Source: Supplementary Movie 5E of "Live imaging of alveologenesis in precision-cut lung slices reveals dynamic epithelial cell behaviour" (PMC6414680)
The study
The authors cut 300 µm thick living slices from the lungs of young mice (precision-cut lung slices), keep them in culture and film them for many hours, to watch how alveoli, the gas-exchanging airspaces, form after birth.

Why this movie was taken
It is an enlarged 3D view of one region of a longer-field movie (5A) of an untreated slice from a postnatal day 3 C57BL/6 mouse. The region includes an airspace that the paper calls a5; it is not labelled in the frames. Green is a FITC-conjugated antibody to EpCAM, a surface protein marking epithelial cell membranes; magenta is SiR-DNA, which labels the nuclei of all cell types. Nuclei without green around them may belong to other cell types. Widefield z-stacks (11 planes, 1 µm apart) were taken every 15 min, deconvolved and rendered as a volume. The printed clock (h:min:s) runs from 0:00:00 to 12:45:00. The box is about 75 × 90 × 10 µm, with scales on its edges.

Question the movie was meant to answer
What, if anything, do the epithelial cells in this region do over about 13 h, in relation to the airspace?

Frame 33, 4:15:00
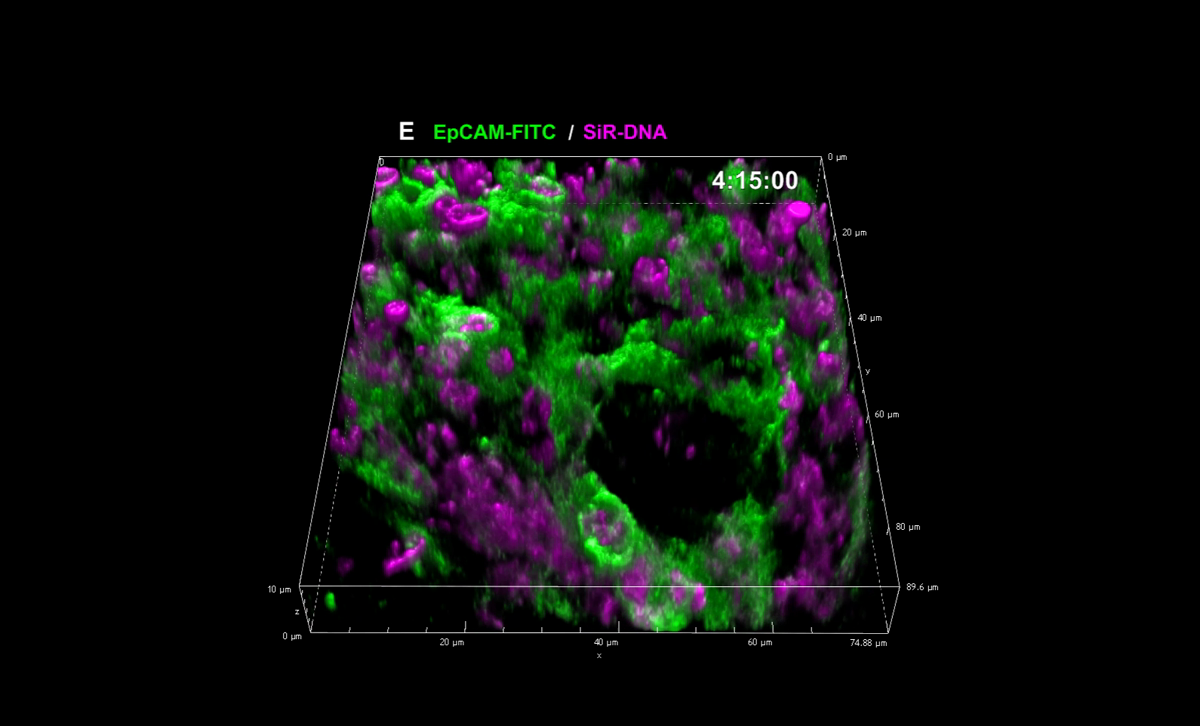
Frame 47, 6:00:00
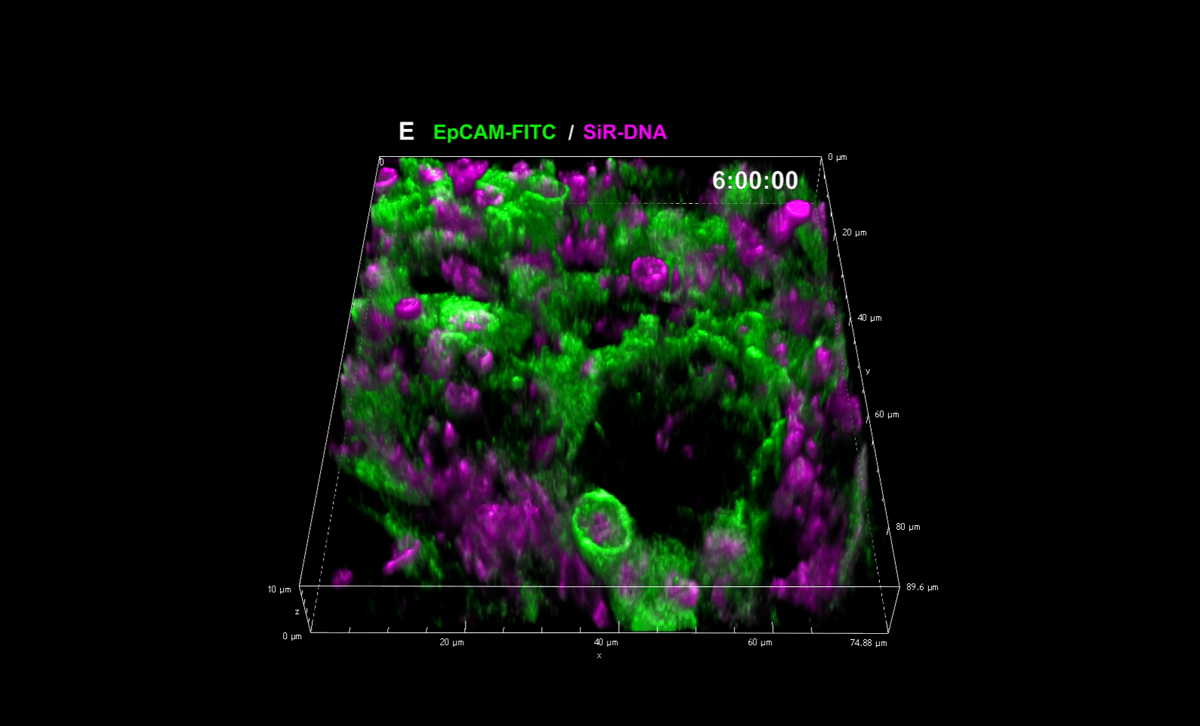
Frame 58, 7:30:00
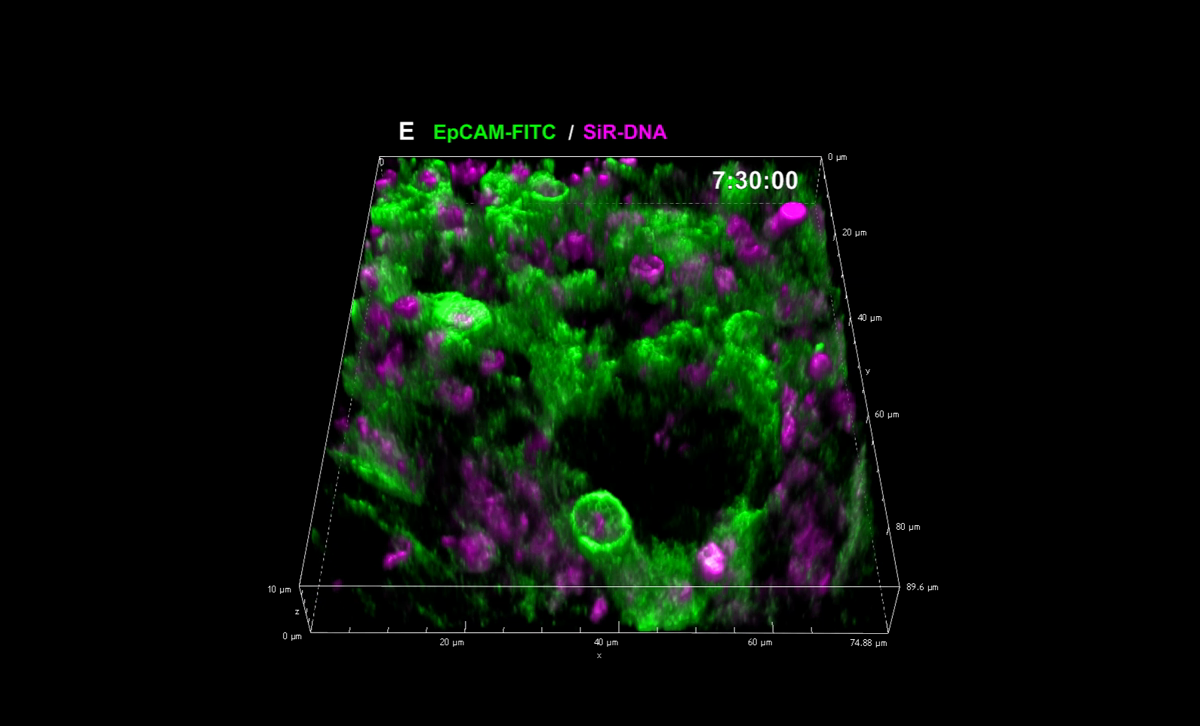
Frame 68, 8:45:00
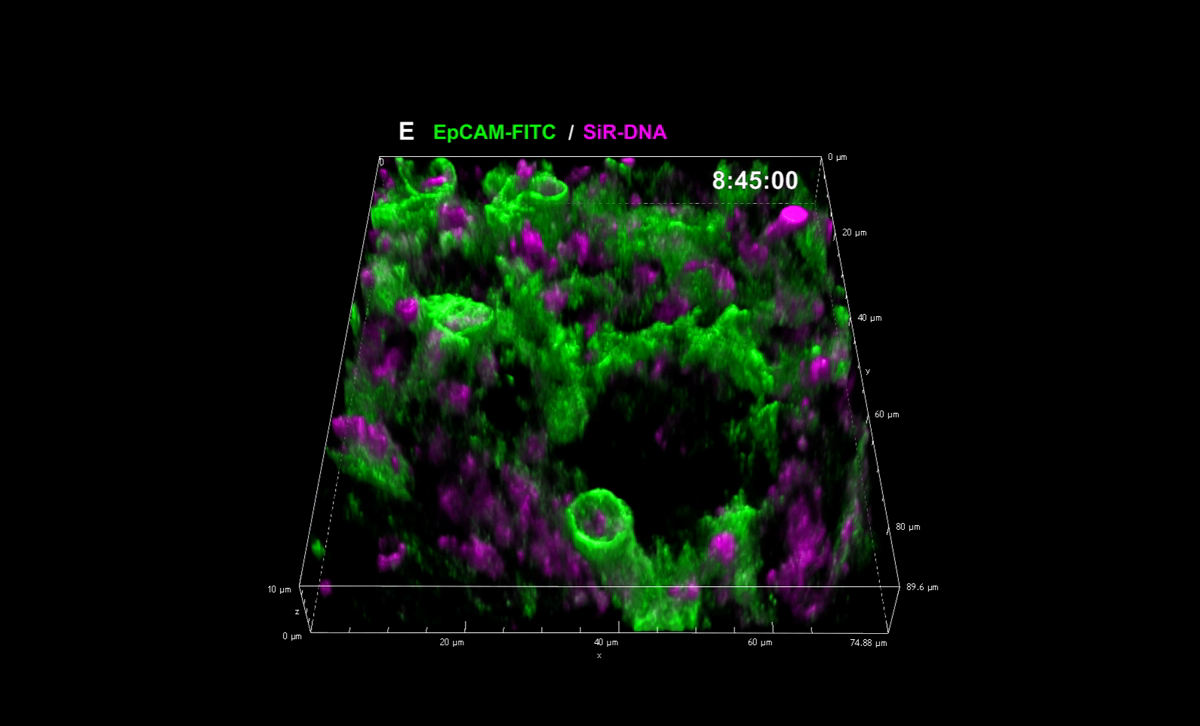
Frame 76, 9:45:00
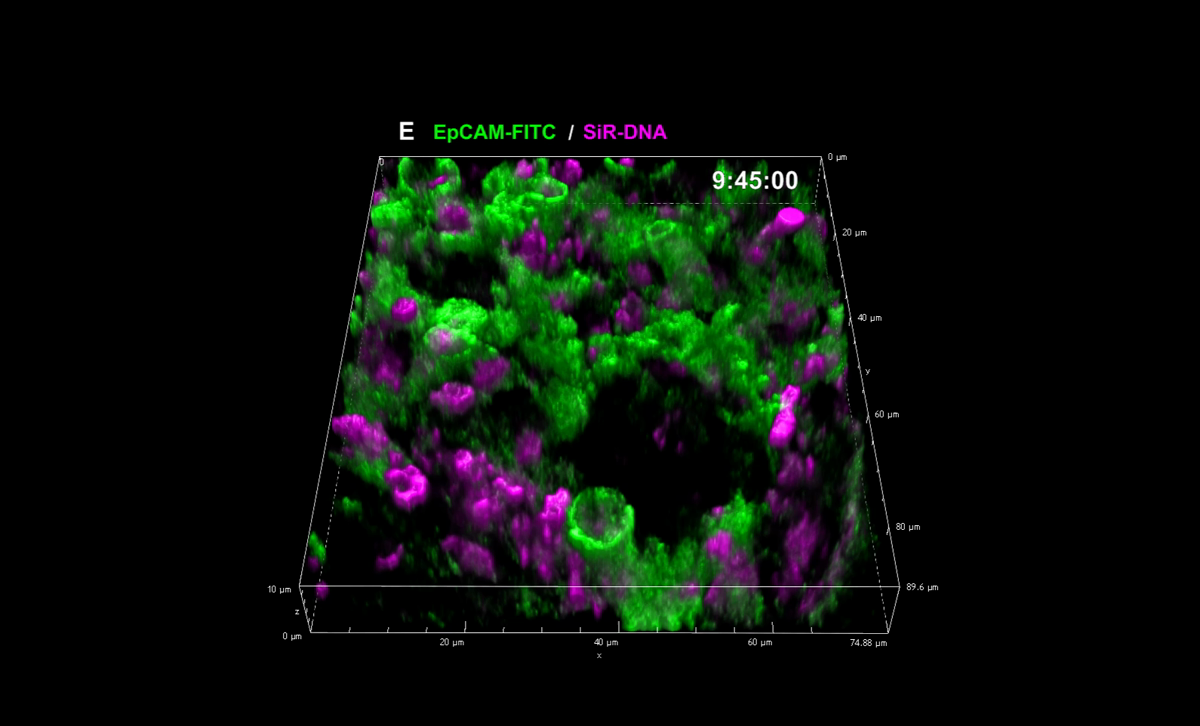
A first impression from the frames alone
A thin epithelial strand forms, is lost and reforms along nearly the same path. Seen: an EpCAM spur lengthens from 4:15 and links the upper and lower epithelium from 6:15 to 7:15. Its lower half is gone by 8:00. A new strand grows downward from 11:30 and is joined by 12:15. Both links grow in order from the upper end. Inference: an epithelial process may probe, retract and re-extend over EpCAM-negative wall cells, so the lining would be reversible at the scale of hours. One thin sheet crossing the volume twice could look the same. The left flank becomes poorly lined near 7:00, just as the right link is complete, which would suit a tilt. It does not recover when the right link is lost, so a simple tilt does not explain the whole sequence.

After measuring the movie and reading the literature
Airspace lining strand disappears from view, then returns
In one living slice of newborn mouse lung, a thin band of epithelial membrane along one side of one airspace looked joined for about five hours, broken for about three, and joined again, but two of three other thin walls measured in the same field also lost or dimmed their weakest point in those hours, so the band may only have slipped out of the shallow imaged depth.

The missing test comes first: whether this strand let go of the wall, or left the imaged depth, needs raw planes above the volume. Only rendered movies are available, so retraction is untested.

The right wall of airspace a5 carries a thin line of EpCAM-positive membrane. The first reader saw it form at 4:15, vanish by 8:00 and reform at 11:30-12:15. The start is wrong: a flank line is present from the beginning, brightens at 1-2 h and looks joined well before 4 h, although the path measure in the oblique view is weak then. At 4:15 a second branch forks from the upper lining and makes contact at about 6 h.

The later break and return are real as signal, in 1 of 1 strand. The weakest point is 24-53 grey levels from 2 to 7.25 h, 5-9 from 8.5 to 10.25 h, and 34-53 from 11.75 h, and the two views of the volume agree on the later break. Loss is gradual, with a remnant to 8.5 h; the new strand descends from the upper stub.

I combined the oblique and top-down views to estimate depth. The strand sits within about 1 um of the upper cut face. Flank nuclei show no large jump and no reversal at the return, which speaks against simple rigid drift. But there is a small shared upward shift at 8.5-8.75 h, and nuclei move by up to about 0.5 um per hour during the gap. Most telling, of three other thin walls measured in the field, the a4 strand is lost at 8 h, a septum below a1 dims at about 8.75-11.25 h and recovers at 11.5 h, and only the a1 lower lining stays joined. Shared timing points to slab or display effects on thin walls. Bright nuclei reach the upper anchor at 9.75 h, so a different cell may also make the second strand.

The source paper prints the sequence without comment: Fig. 3c has the flank lined at 6 h, open at 9 h and lined at 13 h. Its text, as far as read, covers migration and extension. A later volumetric study found epithelial flattening, with AT1-traced cells almost still over 48 h, which does not favour easy reversal. What would be new is reversal alone, and that is not shown.

I put a real local change at about 40% and slab crossing at about 45%. This is one event in one slice, with no independent repeat in the movies opened.

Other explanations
B. Thin strand leaves and re-enters the 10 um slab by small tissue movement or bending (about 45%). For: every item under AGAINST above; lining and flank rose from about 3.5-5 to 8-9 um in the first 4-5 h; only X-Y drift was corrected. Against: no downward return of nuclei at 11-12.5 h; a1 stays joined. Image correlation underestimates drift where tissue is clipped, so this rival stands.
C. Label or display fading in thin walls (about 10%). For: septum dims in the same hours. Against: bulk lining stays bright.
D. A different cell makes the second strand (about 30%, overlaps A and B). For: bright nuclei appear at the upper anchor at 9.75-10.5 h and the new strand starts beside them. Against: no membrane tracing; at least one sits on the wall side.
E. Division or death of the lower cell breaks the link: one nucleus condenses at 7.0-8.25 h. One coincidence, untested.
F. Abrupt large refocus, bleaching or repeated frames (under 5%): not supported. Only 0-15 min shows a large shift, and there the channels disagree (flank 5.4 px green, 1.6 px nuclei), so it is a weak natural control; a smaller one of -1.4 px occurs at 4.75-5.0 h.

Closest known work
PMC6414680 (source, opened): EpCAM-positive cell extension around alveolar walls and migration to a5 in the same slice. Left over: loss and return of one strand, which Fig. 3c shows but the passages read do not describe.
PMC11949025 (opened in passages): multi-day volumetric imaging; epithelial cells cluster, balloon and flatten; none of the flattened cells became round and AT1-traced cells moved very little over 48 h. Same: epithelial spreading. Differs: no break and rejoining in the passages read; the stillness of AT1 cells counts against easy reversal.
Other hits not opened. Two searches, so absence in print is weakly tested.

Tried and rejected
Abrupt refocus at the transitions: no large jump, but small shared shifts (8.5-8.75 h) remain. Bleaching: bulk lining stays bright. Repeated frames: accounted for. First crops missed the flank. Ridge-sampled depth of the lower half is meaningless in the gap. Red-channel stereo in the lower flank was unstable. Shifts in 5D are under 1.2 px but its depth sensitivity was not calibrated. The early rise of all green over 0-4 h leaves growth, labelling and tissue settling open for the first appearance. Stereo depth is relative: box corners were read by eye and the 5A offset fitted.

